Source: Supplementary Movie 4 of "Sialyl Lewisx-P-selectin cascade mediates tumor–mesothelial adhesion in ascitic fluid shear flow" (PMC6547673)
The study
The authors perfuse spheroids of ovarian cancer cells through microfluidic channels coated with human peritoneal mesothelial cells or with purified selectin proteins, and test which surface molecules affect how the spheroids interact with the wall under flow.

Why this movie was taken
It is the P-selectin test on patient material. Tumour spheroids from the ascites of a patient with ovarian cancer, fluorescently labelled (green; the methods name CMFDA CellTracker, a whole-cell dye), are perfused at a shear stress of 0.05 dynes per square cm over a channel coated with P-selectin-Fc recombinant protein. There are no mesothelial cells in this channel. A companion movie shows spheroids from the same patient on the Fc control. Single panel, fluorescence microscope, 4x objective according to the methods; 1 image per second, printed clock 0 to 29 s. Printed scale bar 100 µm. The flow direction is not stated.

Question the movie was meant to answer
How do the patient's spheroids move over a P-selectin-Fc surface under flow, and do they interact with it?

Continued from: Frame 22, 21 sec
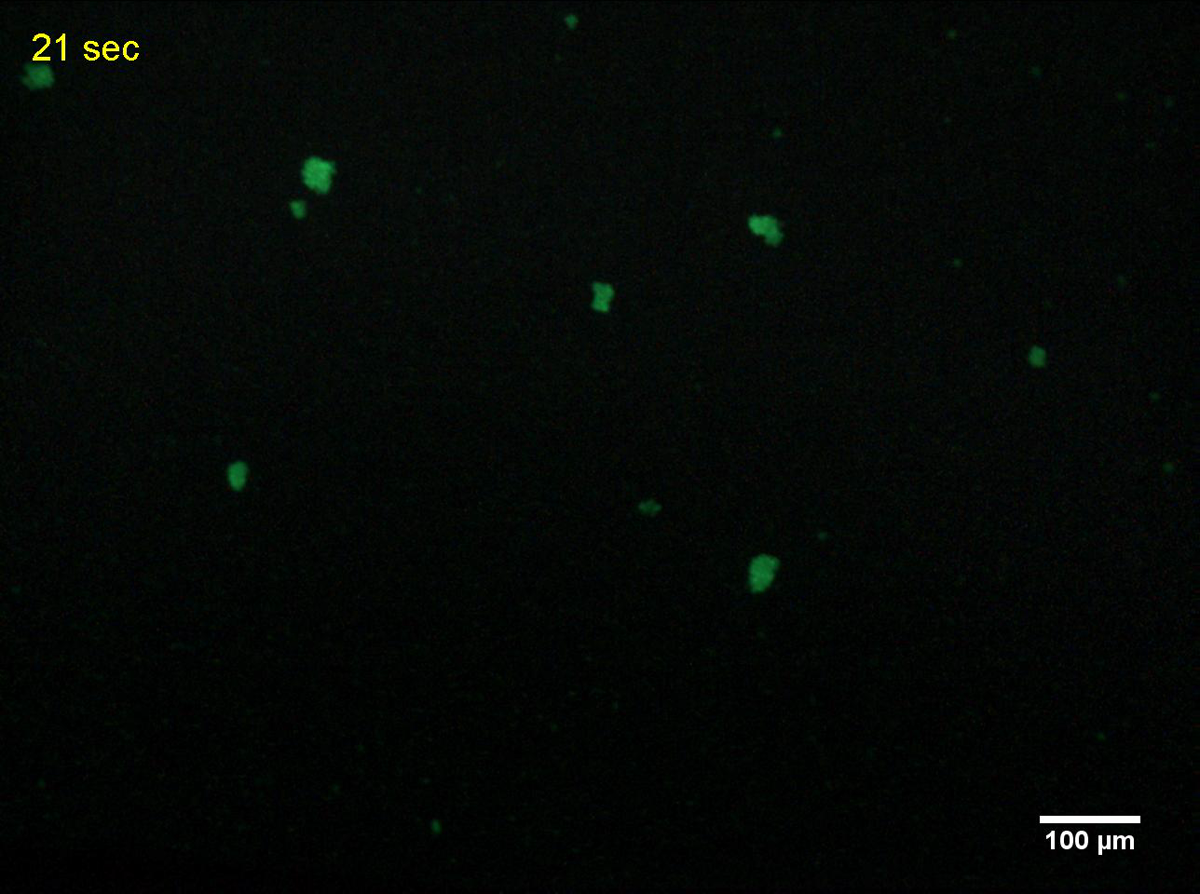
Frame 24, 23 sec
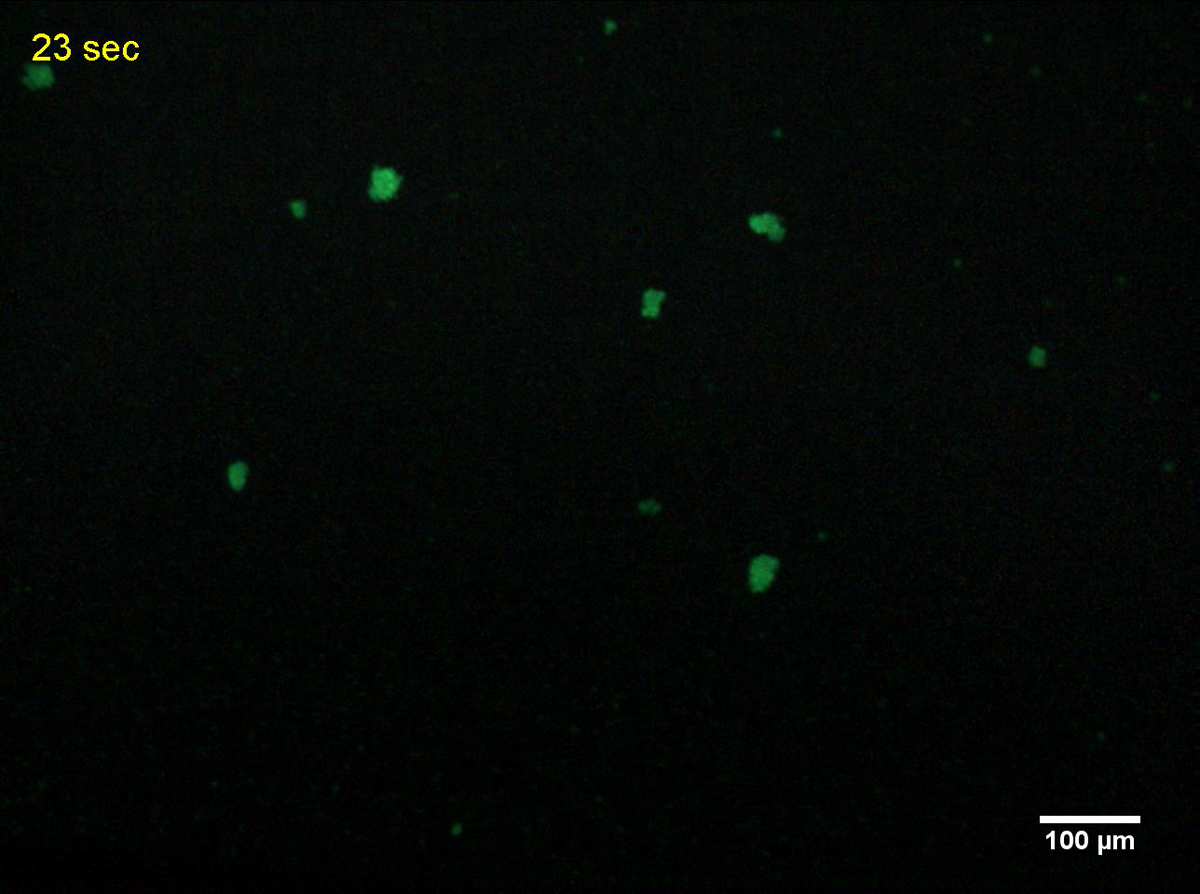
The P-selectin wall keeps hold of the three-lobed spheroid, but that contact is still adjusting. Its centre shifts only about 2–3 µm in two seconds, while its trailing lobe swings upward and the cluster lies more nearly along the flow. This corrects my remark that the swing had nearly ended. Drag probably turns it about a small patch of bonds, bringing new cell surface toward the wall, though nonspecific sticking would permit the same pivot.

The newcomer leaves the small held body behind and returns to about 33 µm/s, so its speed-up was brief. The middle cluster keeps to about 25 µm/s and regains a four-cornered outline after some 50 µm, probably a half-turn. Its C outline with the notch facing downstream has come back every 5 s since the start, about 120 µm apart, with the notch facing upstream in between. That is more than its circumference of roughly 80–90 µm, so it slips as it turns. Clusters on Fc also turn about once in 5 s and travel as far or farther per turn, so the slip is what a free, tumbling cluster would show.

The six earlier held bodies stay arrested.

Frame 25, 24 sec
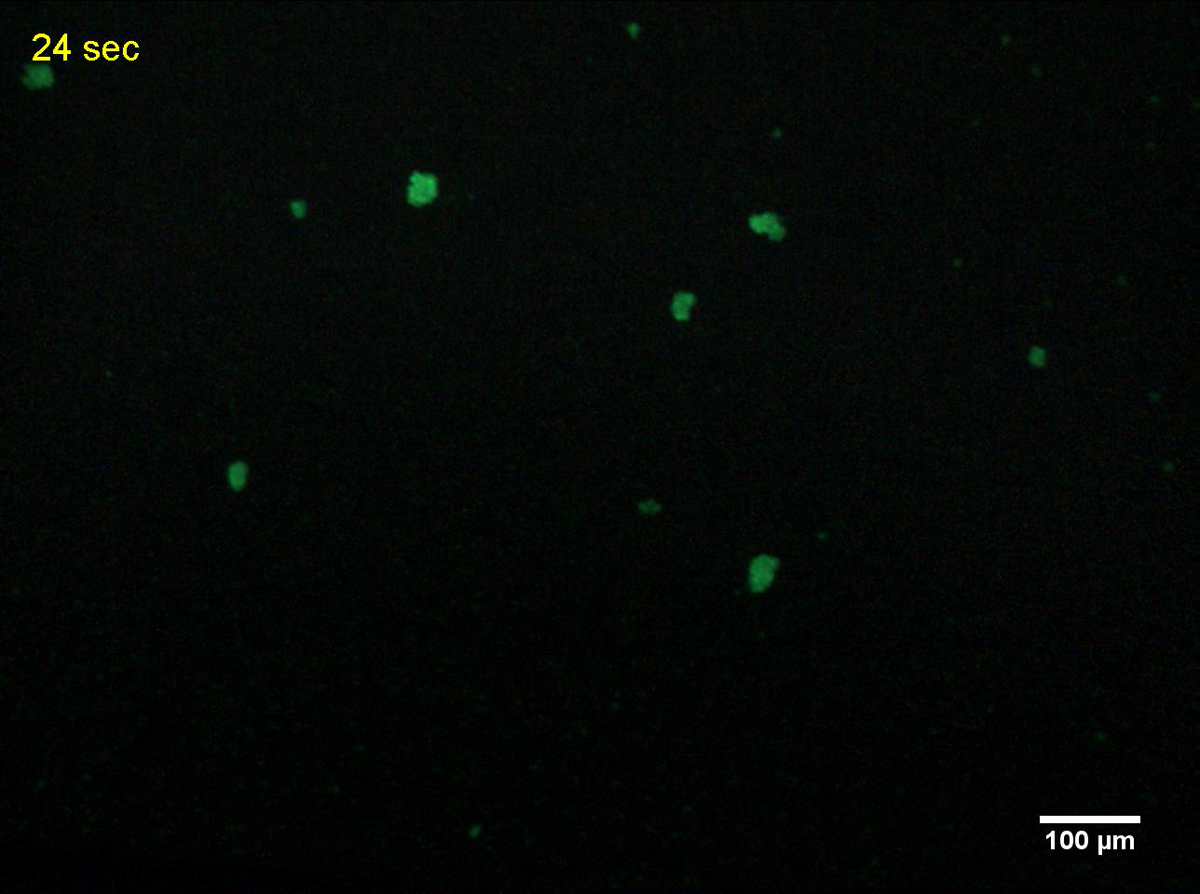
The P-selectin wall now holds the three-lobed spheroid without visible slip or pivot: it shows no measurable displacement and keeps its slanted outline, so the adjustment seen by 23 s has paused. Drag is probably balanced for now by bonds under the lobes touching the wall, though nonspecific sticking would also do this.

The two spheroids still travelling both go slightly faster, the newcomer at about 38 µm/s and the middle cluster at about 30. A small drifting body near the bottom quickens in the same second, so a change in flow or frame timing is more likely than bond loss, yet none of the seven arrested bodies slips.

The middle cluster turns from a four-cornered outline to a C with its notch facing downstream, still compatible with either rolling or free tumbling.

Several faint specks also stay fixed while others drift past, about half of those visible. In the companion Fc channel nearly all specks drift and only about 1% stay fixed. General stickiness of the debris is therefore a poor explanation for the fixed ones, unless the two channels differ in more than their coating.

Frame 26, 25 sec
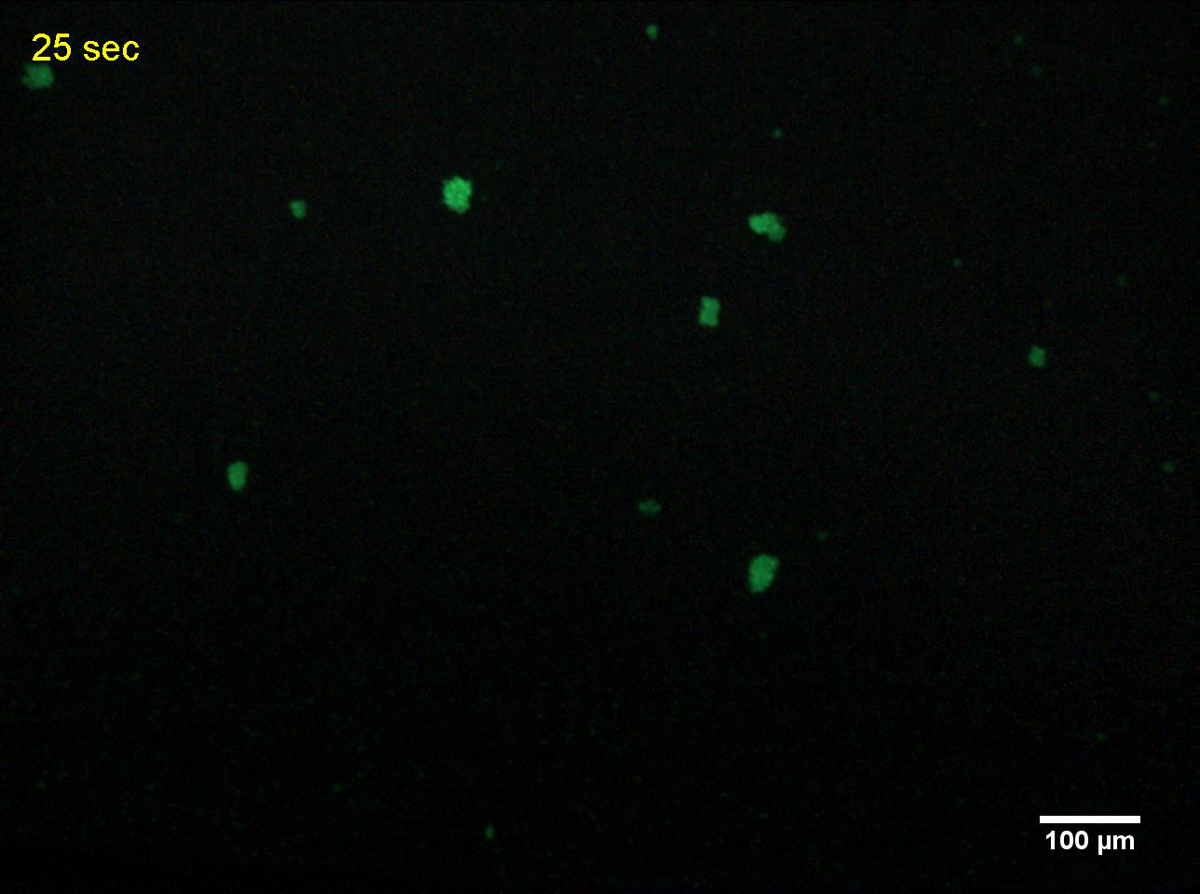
The middle cluster keeps turning without being caught by the P-selectin wall, and its rhythm hints at some traction. Its C-shaped outline becomes narrow and four-cornered again, as at 21 and 23 s, while it covers about 27 µm. If each return marks a half-turn, it travelled about 107 µm in one turn since 21 s, against a circumference of 80–90 µm. In theory, a free sphere close to a wall travels nearly twice its circumference per turn, whereas rolling without slip covers it once, so rolling with some slip is plausible. An irregular shape and one image per second leave this tentative.

The newcomer holds about 36 µm/s and shows knobs around its edge, probably individual cells, so it stays cohesive while turning. The shared quickening I noted at 24 s has not grown, and the middle cluster has eased back.

The three-lobed spheroid and the other six arrested bodies show no measurable movement.

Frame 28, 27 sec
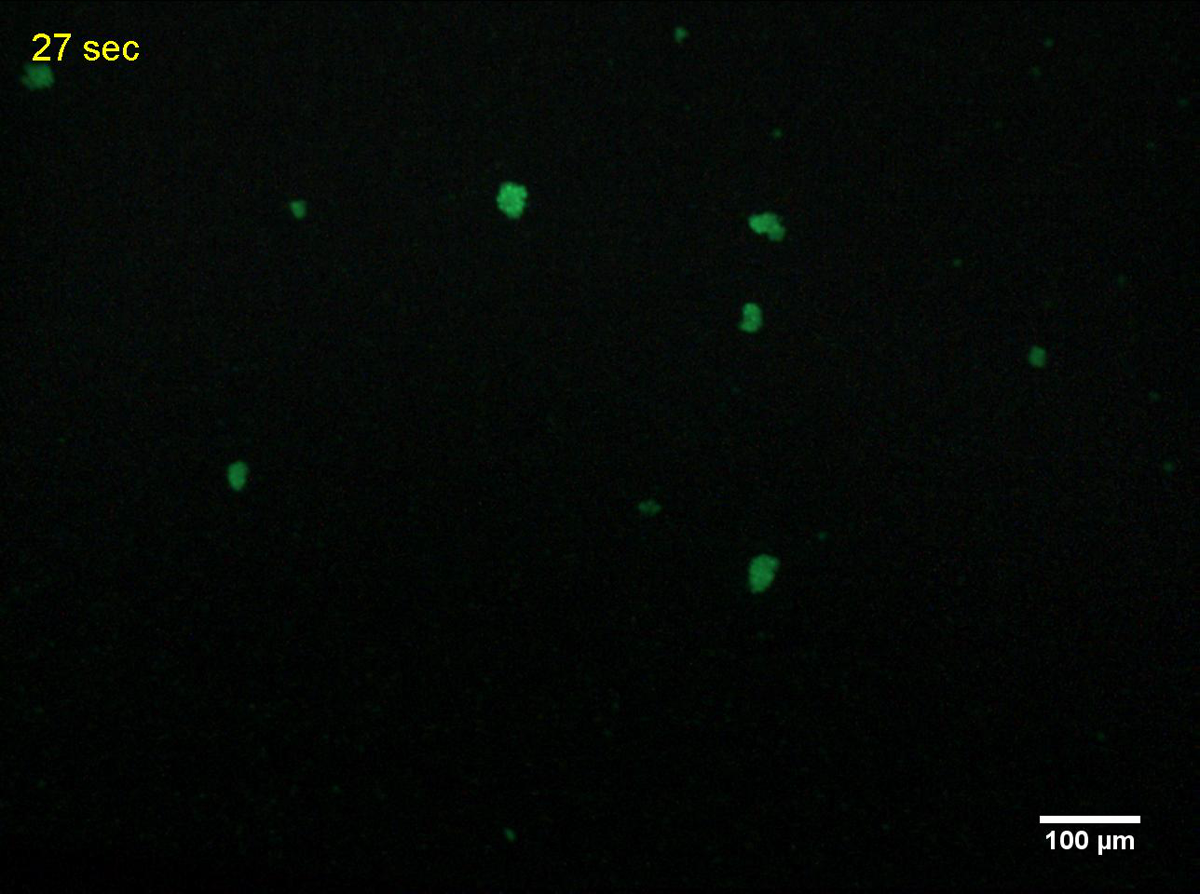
The two travelling spheroids slow together, so a dip in flow, or uneven frame timing, is a better explanation than the P-selectin wall suddenly braking both. The newcomer drops from about 36 µm/s to about 29 and then 25, and the middle cluster from about 27 to about 20–21. The small body near the top edge also slows in the second of these seconds, which supports a shared cause, although independent bond formation under each spheroid remains possible.

Both spheroids keep turning and neither is captured. The middle cluster goes from four-cornered to a notched outline with its cleft now on the upstream side, opposite to 24 s. If that is half a turn completed by 26–27 s, it covered about 48–68 µm, ranging from near non-slip rolling to nearly free tumbling, so my case for traction is weaker.

The seven arrested bodies show no measurable movement; the three-lobed spheroid has now held its slanted position since 23 s, whether through P-selectin or nonspecific sticking.

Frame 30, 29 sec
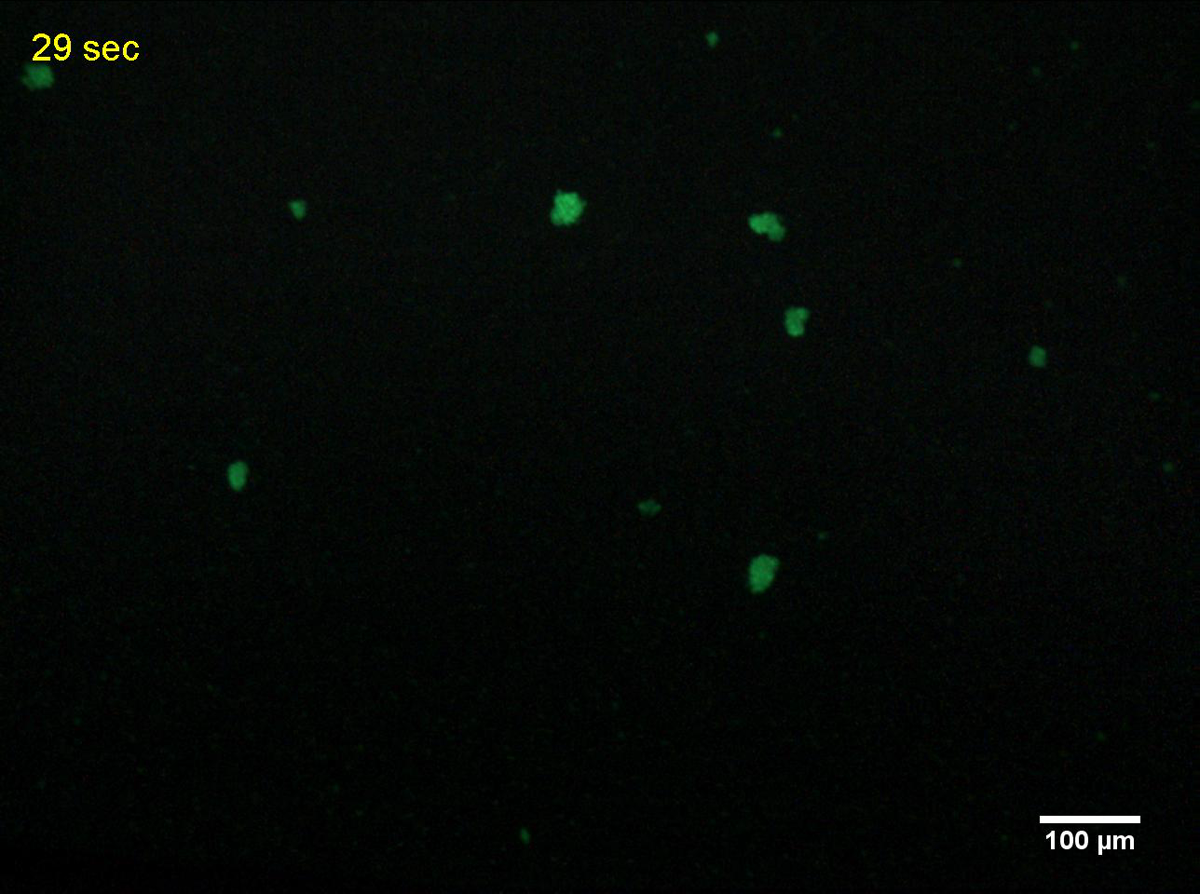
The two travelling spheroids recover speed together, which strengthens the case for a shared dip in flow or uneven timing rather than sudden braking by P-selectin. The newcomer goes from about 22 to 33 µm/s, the middle cluster from about 20 to 24, and the small body near the top edge also quickens. Spheroids in the companion Fc channel speed up and slow down together in the same way. Both travellers keep turning and stay cohesive, but rolling on brief bonds and free tumbling still cannot be told apart.

None of the seven arrested bodies visibly moves. Four have held throughout; the others were stopped during the movie, including the three-lobed cluster, held for about 10 s. These captures from motion are the strongest evidence of wall interaction. On Fc, eight larger bodies from the same patient cross the field and none is arrested, so the holding here probably depends on P-selectin, although one field of each surface cannot exclude a difference between channels. At this low shear, many weak bonds spread over several cells could plausibly produce firm arrest rather than the rolling selectins usually support.

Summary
Ovarian cancer spheroids drifting in fluid can be held at a wall when bonds between cell-surface glycans and selectin outlast the drag. Many cells share that load, which could make weak P-selectin bonds sufficient at this low shear. Four larger bodies stayed held from 0 to 29 s and none broke free. Four others moved at the start, and a fifth entered from upstream at 11 s. Three of these five stopped. The small downstream body stopped by 3–4 s and then slipped about 6 µm between 11 and 17 s without coming free. The lowest upstream cluster stopped by 5 s. The three-lobed cluster alternately slowed and surged, from about 14 µm/s at 11 s to 53 at 14 s, then was caught between 18 and 19 s and pivoted in place until 23 s. The middle cluster and the newcomer kept turning, averaging about 24 and 33 µm/s, without being captured. All clusters stayed cohesive. CellTracker shows position and outline, so bonds are inferred.

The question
The movie shows that the patient's spheroids interact with the P-selectin-Fc surface mainly by stopping. Seven of nine larger bodies were arrested by the end; three stops were seen happening, at about 3, 4–5 and 18–19 s, and four bodies were already held at 0 s. In the companion Fc movie, eight larger bodies from the same patient all keep moving and none is arrested, though one slows to 7–9 µm/s for two seconds. Generic sticking is therefore a poor explanation, and P-selectin the likely cause. One field of each surface, unknown perfusion time before 0 s and no blocking test here leave this short of proof. In other work, ovarian cancer cells also adhered to immobilised P-selectin and blocking it reduced their binding to mesothelium under flow (PMC7463917). The movie does not show slow selectin rolling: the two travellers move about as fast as spheroids on Fc (24–30 µm/s), which also turn, so free tumbling fits them as well.

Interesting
First, capture is nearly all-or-none between spheroids from one patient: the middle cluster travelled about 700 µm uncaught at a free spheroid's pace while others stopped within a second or so. Ligand amount may vary between clusters, although height above the wall could also explain this. The difference is clear, its cause uncertain. Soluble P-selectin-Fc or sialyl-Lewis staining, tracked alongside speed, would test it, as would sialidase or calcium removal.

Second, the three-lobed cluster pivoted after stopping (19–23 s) and then settled. Drag may turn it about a small adhesive patch until more cells touch the wall. I am fairly sure of the pivot, but the strengthening is a guess. Fast interference-reflection imaging of the contact, followed by stepped shear, would test it.

Third, about half of the faint specks stayed fixed, whereas on Fc only about 1% did. They could be labelled cell fragments or vesicles carrying selectin ligands. The contrast is clear, but the Fc channel held many more specks and their identity is unknown. Higher magnification, a membrane or nuclear dye, and counts with P-selectin blocking would test this.

